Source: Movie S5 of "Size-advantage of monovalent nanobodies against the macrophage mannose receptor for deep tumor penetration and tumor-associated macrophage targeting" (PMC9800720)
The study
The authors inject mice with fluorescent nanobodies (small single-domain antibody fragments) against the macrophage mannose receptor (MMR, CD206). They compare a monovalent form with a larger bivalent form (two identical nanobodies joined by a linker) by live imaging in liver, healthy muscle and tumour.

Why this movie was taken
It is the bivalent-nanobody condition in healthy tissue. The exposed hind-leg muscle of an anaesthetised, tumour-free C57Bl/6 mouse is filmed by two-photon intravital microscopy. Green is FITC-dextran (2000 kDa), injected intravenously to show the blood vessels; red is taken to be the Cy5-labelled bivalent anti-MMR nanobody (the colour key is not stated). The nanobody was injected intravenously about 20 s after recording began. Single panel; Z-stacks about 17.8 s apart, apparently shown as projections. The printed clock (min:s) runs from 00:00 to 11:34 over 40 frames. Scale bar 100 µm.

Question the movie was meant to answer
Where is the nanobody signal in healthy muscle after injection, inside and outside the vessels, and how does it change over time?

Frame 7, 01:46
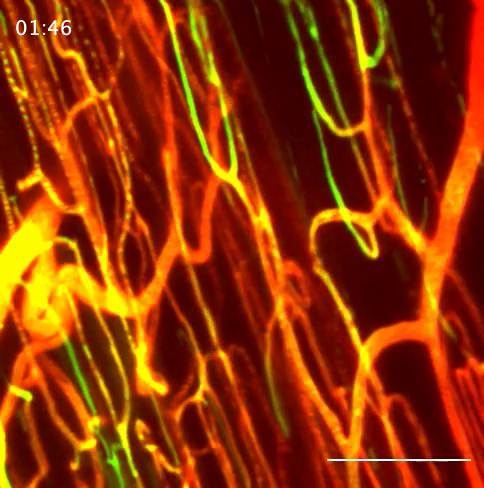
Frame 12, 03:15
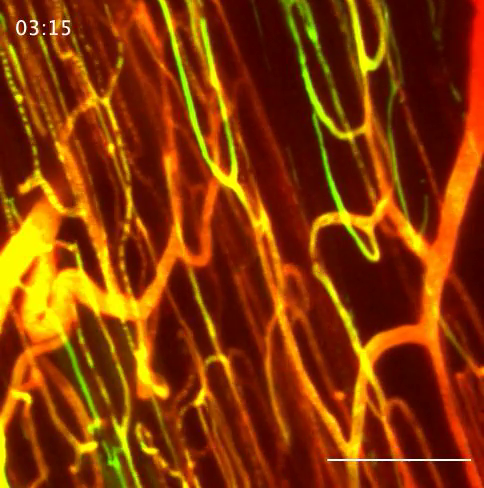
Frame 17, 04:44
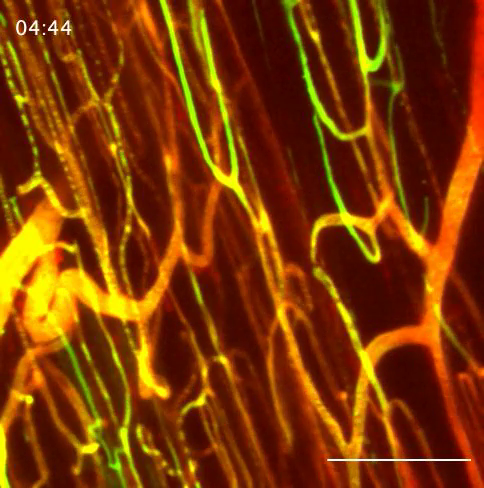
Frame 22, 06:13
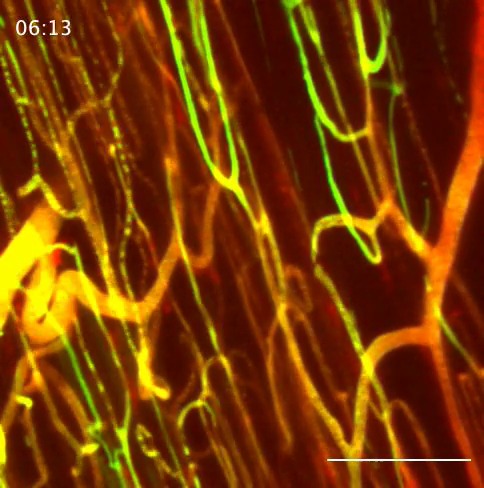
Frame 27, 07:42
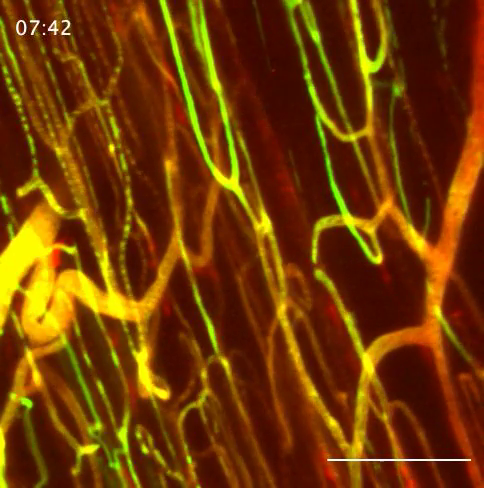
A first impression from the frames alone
Some capillary branches stay dextran-rich and nanobody-poor for about ten minutes, and simple stagnation may not explain it. Seen: these branches are among the brightest dextran capillaries before injection. They gain little lasting nanobody even though they join nanobody-rich vessels. Established: a roughly 30 kDa protein diffuses tens of µm²/s in dilute fluid, so over ten minutes it could spread of order 100 µm or more into truly still plasma from an open junction, whereas 2000 kDa dextran spreads much more slowly. Inference: a purely stagnant branch should slowly fill from its ends. Three alternatives fit better: blood-cell plugs that seal the plasma, very slow flow of old plasma, or slow-flow branches losing nanobody across their walls as fast as it enters while retaining (or even concentrating) dextran. If the last holds, slow capillaries would be the main exchange sites for small binders and would look empty because they extract so well.

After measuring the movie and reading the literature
Stalled muscle capillaries hold dextran but little nanobody
In living mouse muscle, a few capillary branches, most of them nearly motionless, stay bright with a large vessel dye for ten minutes but gain little of the injected nanobody, and the movies do not settle whether it leaks out or never gets in.

The decisive tests, a second dextran given with the nanobody, line-scan flow, a bleaching control and the raw stack, could not be run, so what follows separates a seen pattern from an untested cause.

Seen: most capillaries turn red within two frames of nanobody arrival, but some do not. After removing green-to-red bleed, 3 of 5 measured dextran-rich paths are clearly nanobody-poor: the lower capillary, the far thin limb and the left U hairpin. The two V limbs are too clipped to count.

Two of these three are nearly still. Shadows in the U and thin limb persist between frames (correlation 0.70-0.77, against 0.12-0.14 in two flowing vessels, although a flowing trunk gives 0.41). The lower capillary has too few cells to judge (0.36). When the U pattern breaks up, its dextran falls about fourfold and it turns orange in the same pixels, which depth cannot explain.

A still, open branch should fill from its ends. In the three counted branches no front advances; the lower capillary's red end retreats to nothing. Against this, the vertex end of one V limb does gain red, 12 to 54.

Untested: why. Movie S6 gives one good case for loss through the wall. A pinched-off segment with shadows visibly in place drops in nanobody-to-dextran ratio from 0.52 to 0.12 in twelve frames while its dextran holds; flow-like vessels fall less. But this is 1 of 3 static plugs. The other two gain some red, with saturated green, and were already poor when they arrived. The good case also has near-clipped red early and one abrupt step. Bleaching is unlikely, since fixed spots in S5 brighten, but is not controlled. Sealing by cells, or a junction that exists only in the projection, is equally likely and better explains the emptiest capillary.

The pattern appears in 1 of 3 other movies: S6 (16.7% of bright-dextran pixels, against 14.6% here), not S4 (0%), and not by eye in tumour S8. S6 used the monovalent form, so it is not specific to the bivalent one.

Figure 3A shows these branches without comment, and Figure 3B-D plots only a mean over a dextran mask. The nearest paper I opened, PMC2928191, describes size-selective muscle capillary walls; what remains new is seeing two tracers separate in individual branches. That slow capillaries are the main exchange sites is not supported: they receive too little nanobody.

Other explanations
1. Cell plugs or closed/false junctions in the projection (about 40%, equal to wall loss; favoured for the lower capillary). For: near-zero nanobody throughout; Z-projection hides junctions. Against: U gradient; retreating red end.

2. Slow flow of old or upstream-extracted plasma (about 10%). Holding back diffusion within about 15 µm needs roughly 3-4 µm/s, or nearly 2 mm of old plasma in ten minutes; shadows creep below about 0.04 µm/s in the U and thin limb. Not excluded in the cell-free lower capillary, nor for extracted plasma; S6 plugs 2 and 3 were nanobody-poor when they arrived, which fits such plasma.

3. Photobleaching of Cy5 in still plasma (about 5%). For: still plasma is not renewed. Against: fixed extravascular spots in S5 rise (52 to 108, 21 to 95, 30 to 99), though binding could outrun bleaching; two static S6 plugs do not fade. No S6 fixed-dye control.

4. Depth, bleed-through, saturation (about 5% as sole cause). They exaggerate contrast and disqualify the V limbs, but near-zero local excess in 3 branches and the U switch remain.

5. First-pass trapping of concentrated dextran: may explain high dextran, not fading nanobody.

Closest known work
Nearest opened: PMC2928191 (passages), a review giving about 5 nm as the pore limit of skeletal-muscle capillaries. Same: a size-selective wall passing small proteins and holding large dextran. Differs: no single vessels, stalls or tracer pair. Left as new: the two tracers seen separating branch by branch, in 3 branches here plus S6.
PMC9800720 (source, opened in passages): same data, averaged over vessels.
PMC10887035 (opened; keyword search for stagnation terms had no match): multiphoton drug extravasation in tumour.
Abstracts only: PMC12340613 (brain capillary stalls cause rapid local hypoxia; small solute runs out, but oxygen and brain), PMC10495839 (two-photon stall detection, no second tracer), PMC8087980 (resting muscle capillaries differ in whether red-cell flow is continuous).
Landis/Michel micro-occlusion (established knowledge, not retrieved): filtration from a stopped capillary concentrates retained macromolecules.
Eight searches found no paper showing a nanobody and large dextran separating in single stalled muscle capillaries; older physiology outside the open collection was not reachable.

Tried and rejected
Per-pixel correlation of dextran enrichment with nanobody loss: trend as predicted (S6 ratio retention 0.25 at dextran fold 0.8-1 against 0.11 above 2.5; S5 0.46 against 0.27), but the shared denominator biases it and unstalled S4 shows a weaker version (0.17 to 0.09), so not used. Red retention itself was HIGHER in enriched pixels (S5 0.81, S6 0.38), against simple loss. Dextran concentration in S5: dropped because green clips. Trunk-to-branch nanobody ratios: dropped because red clips. S6 box texture correlation: does not discriminate. One script gave no output; part of a check failed and was rerun.

